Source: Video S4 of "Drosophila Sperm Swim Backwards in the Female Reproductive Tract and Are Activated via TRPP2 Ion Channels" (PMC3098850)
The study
The authors examine what Amo, the fly homolog of the human polycystic kidney disease channel TRPP2 (PKD2), does in sperm. They compare sperm from wild type and amo null males, in saline and inside the female reproductive tract.

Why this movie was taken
To follow a single sperm from an amo −/− male inside a wild type (w1118) female. Sperm tails carry dj-GFP (green) and sperm heads carry ProtB-DsRed (shown in magenta). The lower reproductive tract was dissected into buffered saline right after mating, and imaging began within five minutes of its end. Both colours were recorded simultaneously by fast confocal microscopy, 15 images per second; playback speed is not stated and no clock is visible in the two frames supplied. The movie opens with a title card. The last frame shows one panel, with a dotted outline labelled seminal receptacle (a female sperm storage organ). Scale bar 20 µm. Genotype is taken from the caption and file order; it is not printed in the frames supplied.

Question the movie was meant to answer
How does a single amo mutant sperm move, and how are its head and tail oriented relative to its direction of travel?

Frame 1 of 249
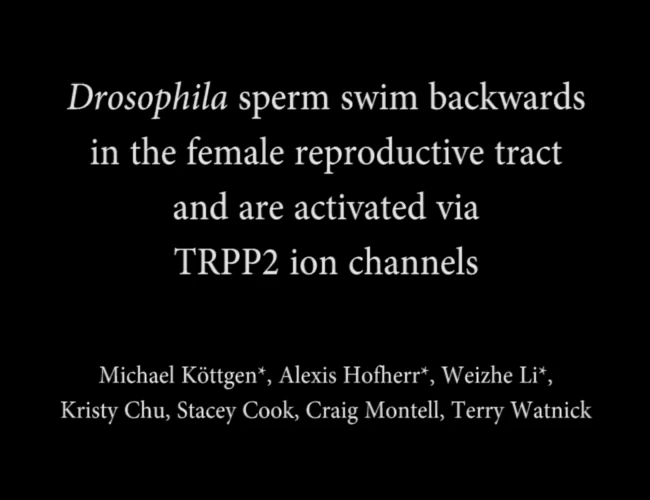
The system is a single Drosophila sperm at work in the female's lower reproductive tract. The cell is nearly 2 mm long and almost all tail. Its axoneme bends through dynein-driven microtubule sliding, and mitochondrial derivatives run alongside it; dj-GFP marks this tail. The needle-like head, only about 10 µm long, holds protamine-packed DNA, so ProtB-DsRed marks the nucleus and gives the cell a readable polarity.

After mating, sperm must travel from the uterus into the narrow, tubular seminal receptacle or the paired spermathecae. Bending waves running from head to tail tip would push the cell head first, and waves running the other way would pull it tail first, so the direction of travel reports how the flagellum is driven. Amo is a calcium-permeable cation channel. In earlier work, amo null males made and transferred motile sperm, but these largely failed to reach storage. The movie asks whether the mutant cell lacks propulsion, changes its beat or is misoriented.

No sperm is visible yet: this frame is a title card. It announces the authors' conclusion, backward swimming and activation through TRPP2, but gives no evidence about this cell's beat, orientation or position, which the coming frames must supply.

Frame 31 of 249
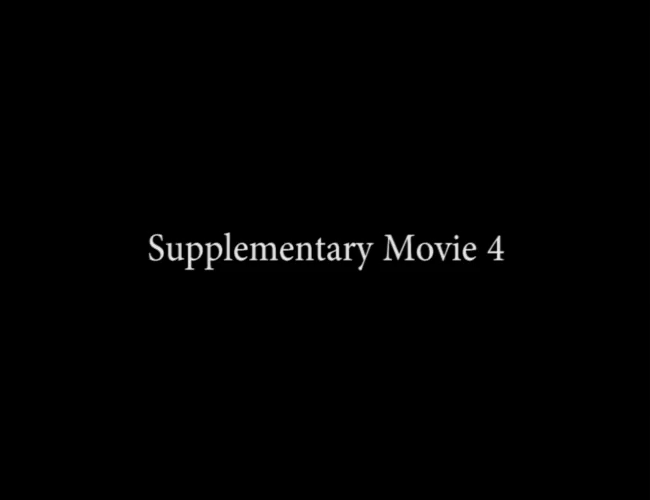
The mutant sperm and the female tract are still unseen: this interval only replaces the title with a second card naming Supplementary Movie 4, so no biological time has passed and nothing can be said yet about whether this cell's flagellum beats, or which end leads.

Once the cell appears, two properties should be judged separately. One is polarity: if the ProtB-DsRed head trails the dj-GFP tail as the cell advances, bending waves are probably running from tail tip toward head. The other is vigour: if Amo's calcium entry mainly tunes the beat, the mutant could keep its direction yet beat more slowly or weakly, whereas if the channel sets wave direction, the head should lead. A single cell without its wild type counterpart can show direction, but a deficit in beat rate would need that comparison.

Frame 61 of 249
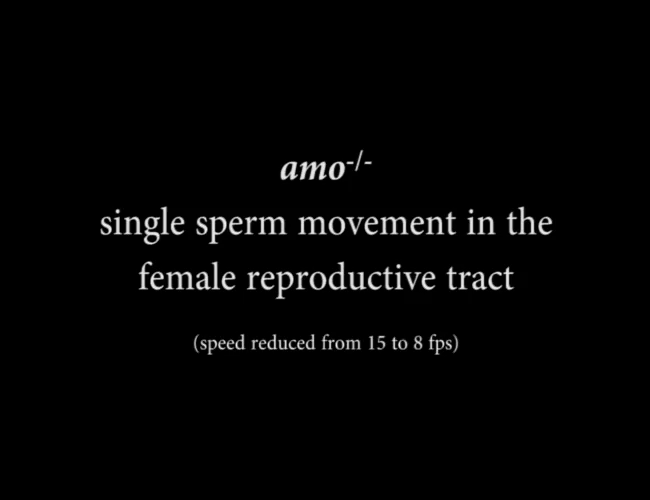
The mutant sperm is still out of view, so the system has shown no change. The new card does confirm that this is an amo −/− cell in the female tract, so whatever beat appears next is produced without this channel.

The card also says playback is slowed from 15 to 8 images per second, so the flagellum will seem to bend at roughly half its true rate. A sluggish-looking tail must not be read as loss of Amo-dependent calcium entry until the rate is scaled up about 1.9-fold and set against wild type. Each original image spans about 67 ms, so bending waves recurring faster than about 7 per second could appear slowed or even reversed. Net travel of the ProtB-DsRed head relative to its dj-GFP tail is therefore the safer guide to which end leads.

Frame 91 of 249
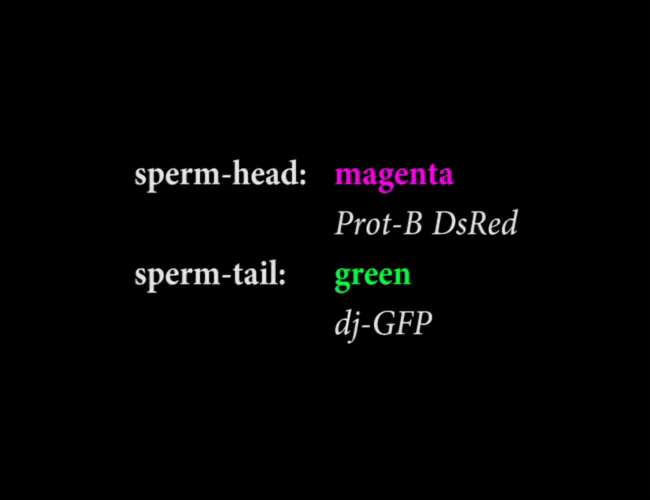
The mutant sperm has still not appeared, so the system shows no change; the card only confirms that ProtB-DsRed marks the head and dj-GFP the tail.

Both labels are structural. In other work, protamine B replaces histones as the spermatid nucleus condenses, and Don Juan protein is made late in spermatogenesis and sits along the mitochondrial derivatives that run the length of the flagellum. The dj-GFP signal should therefore trace the tail's shape as the neighbouring axoneme bends it, but it reports neither dynein activity nor calcium entry. Because mature sperm make essentially no new transcripts, changes in brightness over the coming seconds would more likely mean the tail is moving through the focal plane than that its physiology is changing. Any effect of losing Amo must be inferred from movement alone.

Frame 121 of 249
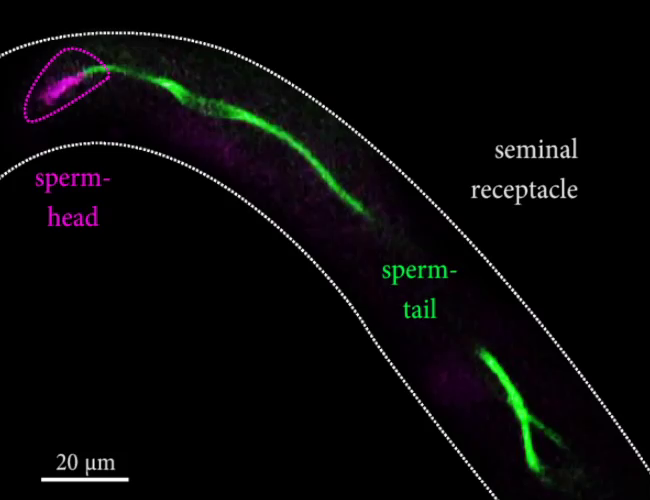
The amo −/− sperm now lies inside the seminal receptacle, so losing Amo did not keep this cell out of the storage duct. Earlier work reporting poor storage of mutant sperm therefore describes how often they get in or stay, not an absolute block.

The ProtB-DsRed nucleus is compact, about 10 µm long, and continuous with a dj-GFP tail that runs lengthwise along a lumen about 25 µm wide. Little more than 100 µm of tail is in view. The rest of this nearly 2 mm flagellum must lie out of focus or beyond the field, as the gap along the tail suggests.

The flagellum holds shallow bends, and its smeared stretch behind the head probably reflects sideways movement during the exposure, a hint of active beating. The fork farther along could be the tail folded back, movement between scans or another tail. One view fixes the head-tail axis but not which end leads.

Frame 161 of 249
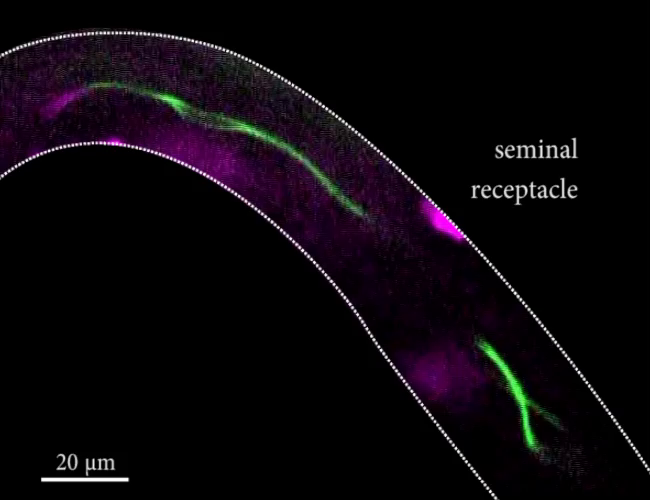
The mutant sperm has not demonstrably beaten or advanced in this interval. Its head-tail axis and every fine detail of its dj-GFP tail recur: the bright kink behind the head, the smeared stretch, the gap and the fork. A beating flagellum would be unlikely to repeat all of this, so both views probably show the same captured instant, first as an annotated still and now as the movie begins. The head's apparent shift of about 4 µm matches a slight vertical rescaling of the image. It should be read as neither locomotion nor evidence that losing Amo paralyses the cell.

The ProtB-DsRed channel now shows diffuse patches beside the tail and brighter ones at the duct edge, probably a display change revealing tissue autofluorescence, although out-of-focus sperm heads are possible. If these patches are wall tissue, the outline encloses the wall as well, and my earlier lumen width of 25 µm was too large. A narrower lumen would confine the tail's bends more tightly.

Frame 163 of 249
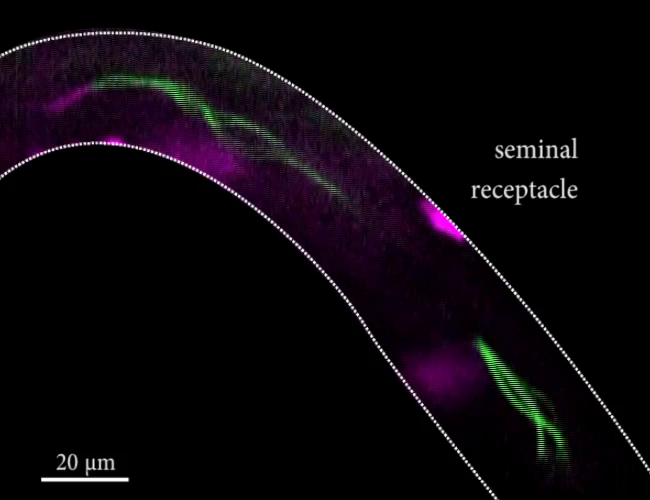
The amo null sperm is now visibly beating: its tail changes shape while its head moves less than 2 µm, so losing Amo has not stopped this flagellum from bending. The dj-GFP tail shifts sideways by roughly 4–5 µm both behind the head and in the farther stretch, while the ProtB-DsRed head mostly tilts slightly. Dynein-driven sliding in the axoneme is the likely cause, since passive dragging by the duct should also move the wall patches, which stay still.

The paired, striped strands are one tail captured at two moments and interleaved by the video. The farther fork needs another explanation, because it was already present in an unblended image. It probably shows the tail swinging between two positions while that single image was being recorded, which would suit a fast beat, although a second tail is not excluded.

The kink nearest the head is replaced by a crossing about 10 µm farther along the tail, but interleaving and sparse sampling make that unsafe evidence for wave direction. With no clear net advance, which end leads remains open.

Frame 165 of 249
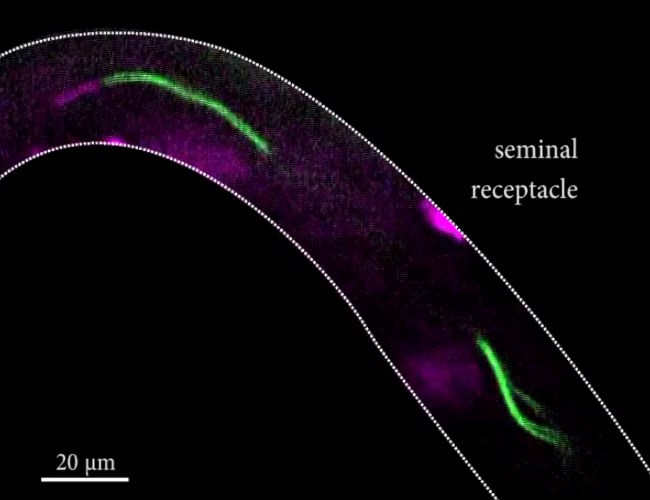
The amo null sperm gives its first hint of moving tail first: its ProtB-DsRed head slides about 2 µm toward its own tail, in small steps of the same sense, while the wall patches stay put, so the duct is not carrying it. The head also rises slightly toward the outer curve, so this could still be the back-and-forth recoil of a beat; only continued displacement would establish net travel.

The flagellum keeps bending. The stretch behind the head relaxes from a kinked shape into a smooth, shallow arc, and about 20 µm of its far end drops from view, probably because the bend carries it out of the focal plane, so the beat may be three-dimensional. Farther along, the tail develops a pronounced bend toward the inner wall.

Near the head the doubled strands merge into one line, supporting the single-tail reading. The farther bend seems to sit slightly more distally than before, which would not fit simple tip-to-head waves, but sampling is too sparse to assign wave direction.

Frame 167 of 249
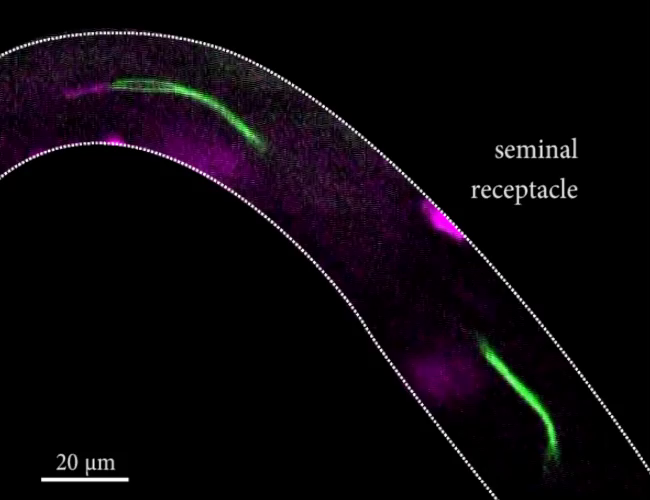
The amo null sperm keeps backing toward its own tail, which strengthens the case for tail-first travel. Its ProtB-DsRed head and head-tail junction slip another 2 µm or so in the same sense without rebounding, for roughly 4 µm in total, while the wall patches stay fixed. A slow beat recoil is not excluded over so short a distance.

The flagellum is actively bending without Amo: its farther stretch swaps a bow toward the inner wall for one toward the outer wall, as expected when dynein sliding alternates between opposite sides of the axoneme. This reversal occurs almost in place, so the distal shift I noted earlier is weak evidence about wave direction, and sparse sampling prevents a reliable beat rate.

A dim middle stretch of dj-GFP tail briefly appears beyond the near segment, then fades. It partly bridges the gap, favouring one continuous tail weaving through the focal plane.

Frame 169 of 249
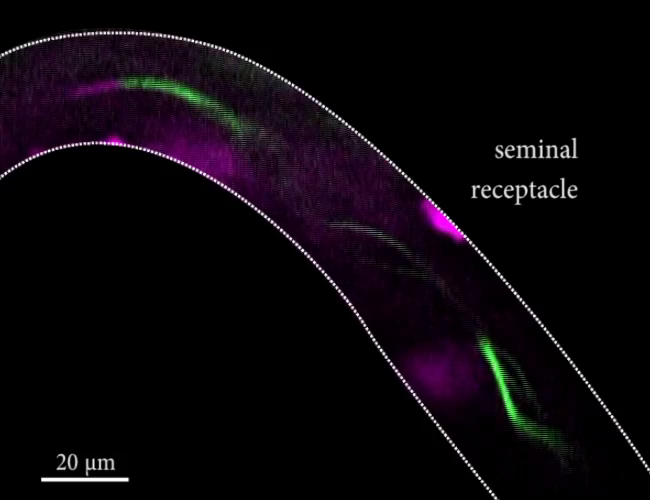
The amo null sperm keeps backing tail first. Its ProtB-DsRed head and head-tail junction slide about another 2 µm toward the tail while the wall patches stay fixed, bringing the total to roughly 6 µm.

Meanwhile the farther tail swings back from a bow toward the outer wall to a sharper one toward the inner wall. Together with the previous reversal, this makes an apparent full back-and-forth cycle without Amo, probably as dynein sliding alternates between opposite sides of the axoneme. The head did not rebound during it, so beat recoil now explains the slip less well than net travel, although a slower recoil remains possible.

A dim middle stretch of dj-GFP tail now runs into the farther segment, whose near end barely moves sideways. This strengthens the single-tail reading and suggests that the gap is tail lying outside the focal plane. The doubled middle strands are probably two moments interleaved, so wave direction remains unresolved.

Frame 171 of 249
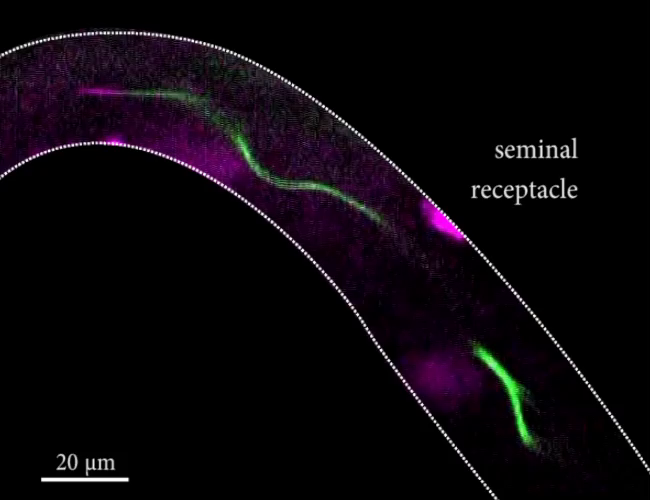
The amo null sperm is bending in a travelling-wave-like shape, with bends of opposite sense in sequence along one tail. Behind the head, the flagellum arches toward the outer wall, dips toward the inner wall, then arches outward again roughly 35–40 µm farther on. Dynein sliding is therefore probably active on opposite sides of the axoneme at different points along the tail at once.

Most of this change is abrupt, coming late in the interval. The outward arch of the middle stretch now lies nearer the head than the earlier middle arch. If it is the same bend, the wave runs tip to head, as tail-first travel requires, but sampling this sparse could equally pair different bends.

The head tilts and slips about another 2 µm toward its tail, some 8 µm in total with no rebound, while the farther tail reverses its bow again. The dj-GFP tail can now be followed almost unbroken from head through middle stretch, confirming that part of the earlier gap was out-of-focus tail.

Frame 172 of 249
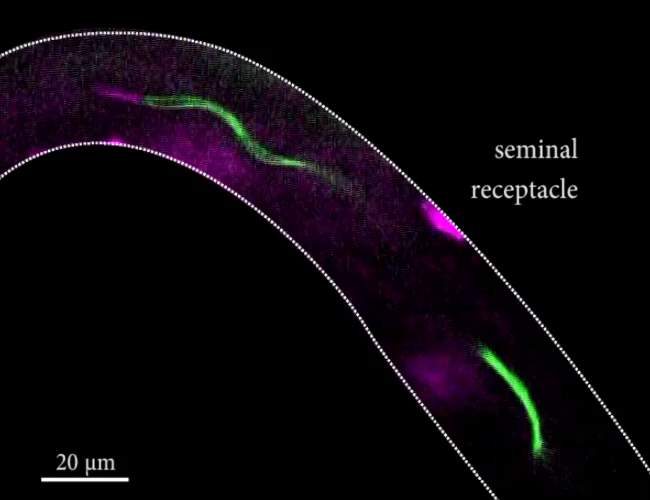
The amo null sperm slips tail first again, and faster: its ProtB-DsRed head and head-tail junction move about 4–5 µm toward the tail between two successive images, some 67 ms apart, while the wall patches stay fixed. The total is now about 14 µm, more than one head length, without a rebound. This makes net tail-first travel the best reading, with the flagellum itself the likely motor.

The middle stretch swings several micrometres toward the outer wall, and its dip and next outward arch now lie closer to the head-tail junction by roughly 6–7 µm. That could be a bending wave running from tip to head, but even successive images are too far apart to match bends safely. In other work, sperm from the uterus beat at about 13–15 Hz (PMC10786823, PMC5765343), so nearly a whole cycle could pass between images and reverse the apparent direction. The first arch behind the head mostly slides along with the cell, and the farther tail loses its double curve for one smooth outward bow peaking more distally. Wave direction therefore rests on the travel, not on these crests.

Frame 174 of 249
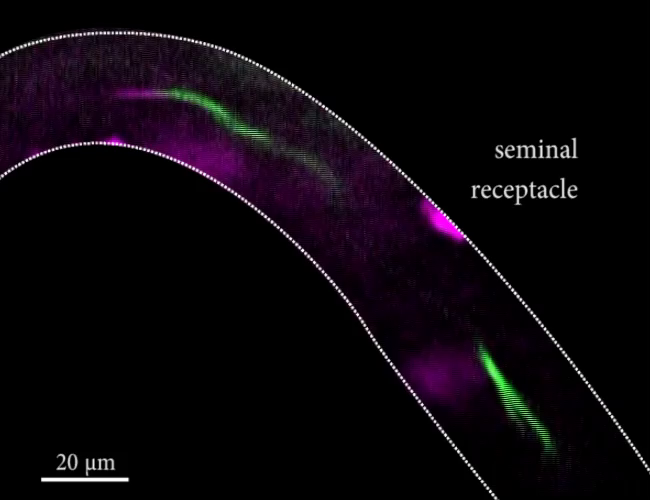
The amo null sperm advances tail first again: its ProtB-DsRed head and head-tail junction move another 3 µm or so toward the tail in about 0.1 s, about 17 µm in total without rebound, while the wall patches stay fixed.

The dip behind the head ends several micrometres closer to the junction but hardly shifts along the duct, so the cell appears to slide through its own bend. That is what a tip-to-head wave pulling with little slip would produce, and the first arch also lies nearer the head along the tail. My earlier impression that it mostly rides with the cell may therefore be only a phase of the cycle. However, two moments are interleaved here and the beat probably outruns the imaging, so these crests need not be the same ones.

The farther tail swings about 5 µm toward the inner wall while its distal end swings outward, reversing its bow again. Dynein-driven bending thus continues without Amo, and so does tail-first propulsion.

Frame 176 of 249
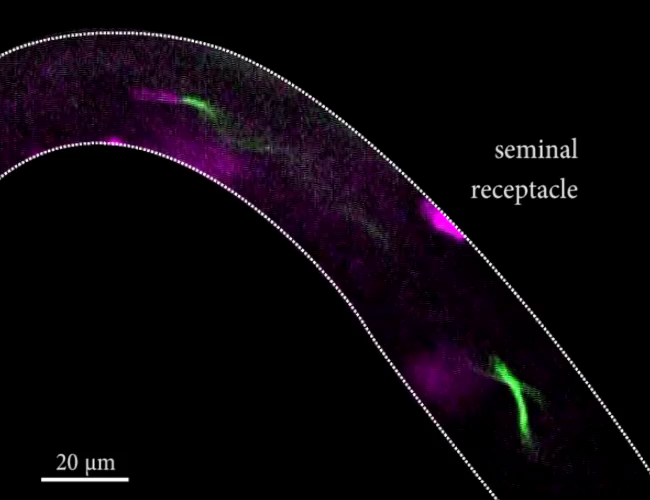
The amo null sperm keeps pulling itself tail first: its ProtB-DsRed head and the head-tail junction advance another 4–5 µm, about 22 µm in total without rebound, while the wall patches stay fixed. That is roughly 45 µm/s, so propulsion has strengthened since the first slow slips.

The flagellum bends more tightly behind the head. Its first arch steepens close to the junction, and the dip beyond it ends roughly 7–9 µm nearer the head along the tail. This dip also lies farther headward along the duct while the cell has gone the other way, as a tip-to-head wave pulling with some slip would produce. A fast beat sampled this slowly could give the same picture by chance, and the tail here is faint, so it remains a suggestion.

The dj-GFP tail dims behind the first arch yet becomes traceable some 15 µm farther into the gap, so bending probably also carries it through the focal plane. Farther along, its distal end swings inward by several micrometres, renewing the outward bow. The faint crossing arms there are probably the same tail at another instant, not a second sperm.

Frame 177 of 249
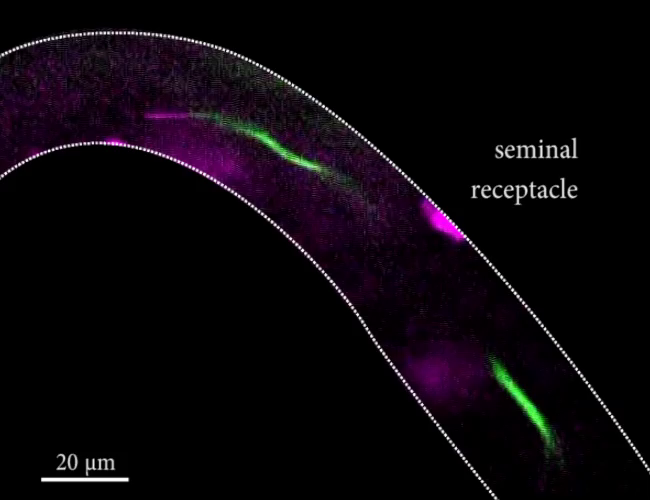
The amo null sperm keeps travelling tail first, now with a strong sideways beat. Its ProtB-DsRed head and head-tail junction advance about another 4 µm toward the tail, roughly 26 µm in total without rebound, while swinging about 3 µm toward the inner wall. The wall patches stay fixed, so the bending flagellum is probably throwing the head sideways rather than the duct moving it.

The steep arch behind the head gives way to a shallow S farther along the tail. This could be the next arch arriving headward or the old one flattening or moving away, so this step neither supports nor contradicts a tip-to-head wave. The dj-GFP tail dims at the junction while the stretch beyond brightens, probably because bending exchanges which part lies in focus.

Farther along, the distal end swings about 5 µm outward, leaving the tail nearly straight along the duct. The faint crossing arms vanish, favouring one tail recorded at different instants. Dynein-driven bending thus continues at both stretches without Amo.

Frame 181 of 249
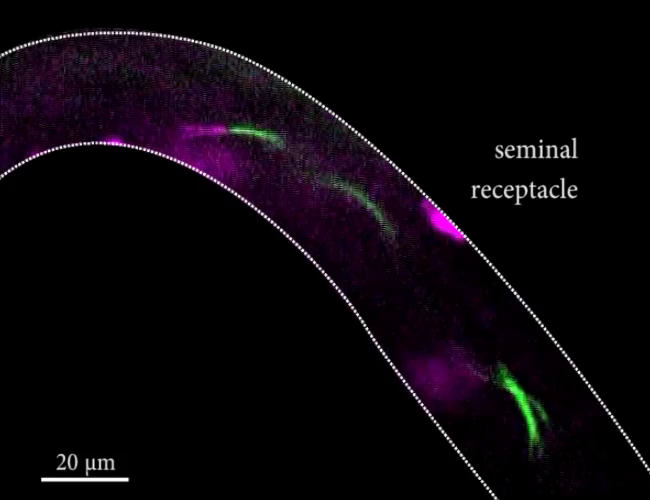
The amo null sperm is now in its fastest tail-first run so far: its ProtB-DsRed head and head-tail junction travel about 10 µm toward the tail in roughly 0.2 s, near 50 µm/s and about 36 µm in all, drifting closer to the inner wall as they follow the duct. The wall patches stay fixed. In the first half second of the recording the cell covered only about 10 µm, so thrust has risen several-fold without Amo, probably because the beat strengthened or gripped the surroundings better.

The shallow S behind the head is replaced by a short outward arch at the junction and another about 25–30 µm farther along, with dim dj-GFP tail between them. The second arch appears late, where tail was barely visible, so it may have risen into focus rather than arrived as a wave. Wave direction stays provisional.

The far stretch swings inward, partly back, then bows outward, yet its near end hardly moves along the duct. If this is the same tail, new lengths must be threading through that point; a second sperm is not excluded. A faint extension there bends toward the inner wall, suggesting the tail curves out of focus.

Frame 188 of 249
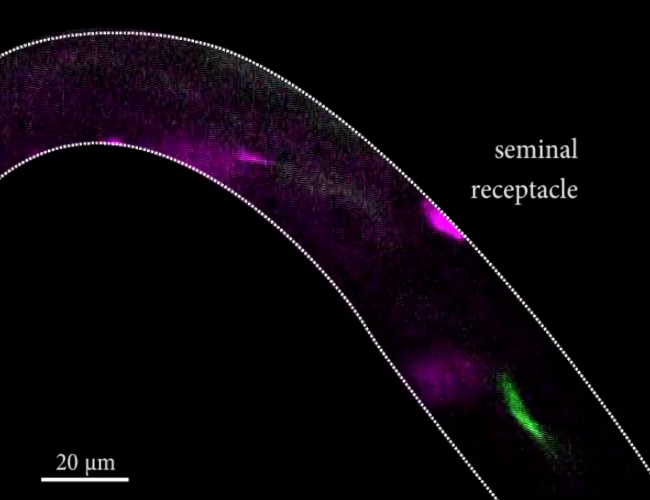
The amo null sperm keeps reversing along the duct tail first: its ProtB-DsRed head and head-tail junction advance about 12 µm toward the tail in 0.4 s, roughly 48 µm in total, while wall patches stay fixed. At about 30 µm/s the run is slower than the burst just before it, so thrust rises and falls even without Amo. The steps vary but do not rebound, and the head tilts as it follows the duct's curve closer to the inner wall.

Behind the head, the two-arch shape merges into one long outward arch, then returns. The second arch re-forms at nearly the same place in the duct although the cell has slid past, and its far end then retracts about 5 µm headward. A tip-to-head wave would produce both, but tail following a fixed path through the focal plane could mimic them. The final dimming of the near dj-GFP tail is probably such defocus.

The far stretch ends bowed toward the inner wall instead of outward, so bending continues there without Amo. Its near end still stays put; a faint strand briefly reaching toward the middle tail favours one cell threading past.

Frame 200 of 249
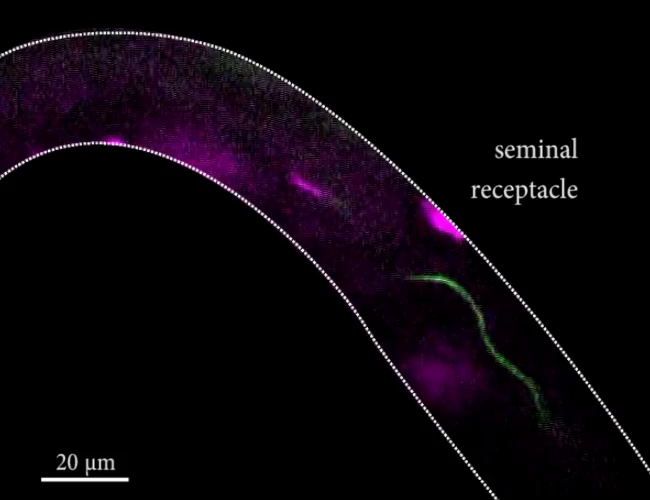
The amo null sperm keeps travelling tail first, its ProtB-DsRed head advancing about 14 µm toward the tail, roughly 62 µm in all, while the wall patches stay fixed. Midway the head swings about 3 µm between the two sides of its path, more than once, then tilts to follow the duct's curve, so the beat still throws it sideways.

The flagellum now shows that its near and far stretches probably belong to one cell. The dj-GFP tail briefly runs almost unbroken from the head toward the far stretch, and then about 50 µm of smooth, wavy tail fills the former gap while the part nearest the head fades. The far stretch's fixed near end was therefore probably a focal boundary, weakening my suggestion of a second sperm.

That wavy length holds alternating bends, outward arches about 28 µm apart, consistent with dynein sliding that alternates along the axoneme without Amo. Up to here the far stretch has swung at an apparent 4 Hz or so. At 15 images per second this could equally be a true beat near 11 Hz, closer to the 13–15 Hz reported for sperm from the uterus (PMC10786823, PMC5765343). Wave direction therefore remains inferred from travel.

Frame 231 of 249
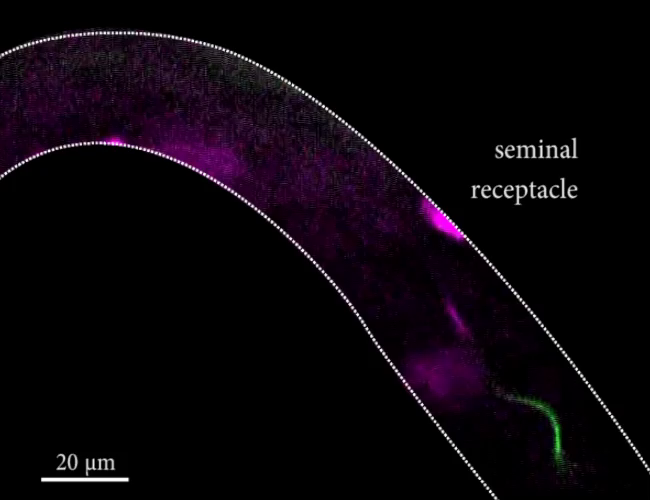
The amo null sperm is in sustained tail-first travel. Its ProtB-DsRed head advances about 46 µm toward the tail in some 1.7 s, roughly 108 µm in all and about 27 µm/s, while the wall patches stay fixed. The steps are uneven, and the only backward ones are slips of about 1 µm as the head tilts. Over this distance, beat recoil can no longer explain the movement.

The head rocks repeatedly between shallow and steep tilts, probably as successive bends reach the junction. It ends within a few micrometres of where its own middle tail lay at the start, so the flagellum appears to tow the head along the route it has already threaded.

The visible dj-GFP tail keeps ending at about the same place in the duct while the head closes on it, as expected if the tail slides out of focus there. An outward arch near that point disappears and returns as the cell passes. Repeated tip-to-head waves would fit, but the crests cannot be matched. Losing Amo has therefore not abolished tail-first propulsion; whether it slows the beat needs the wild type.

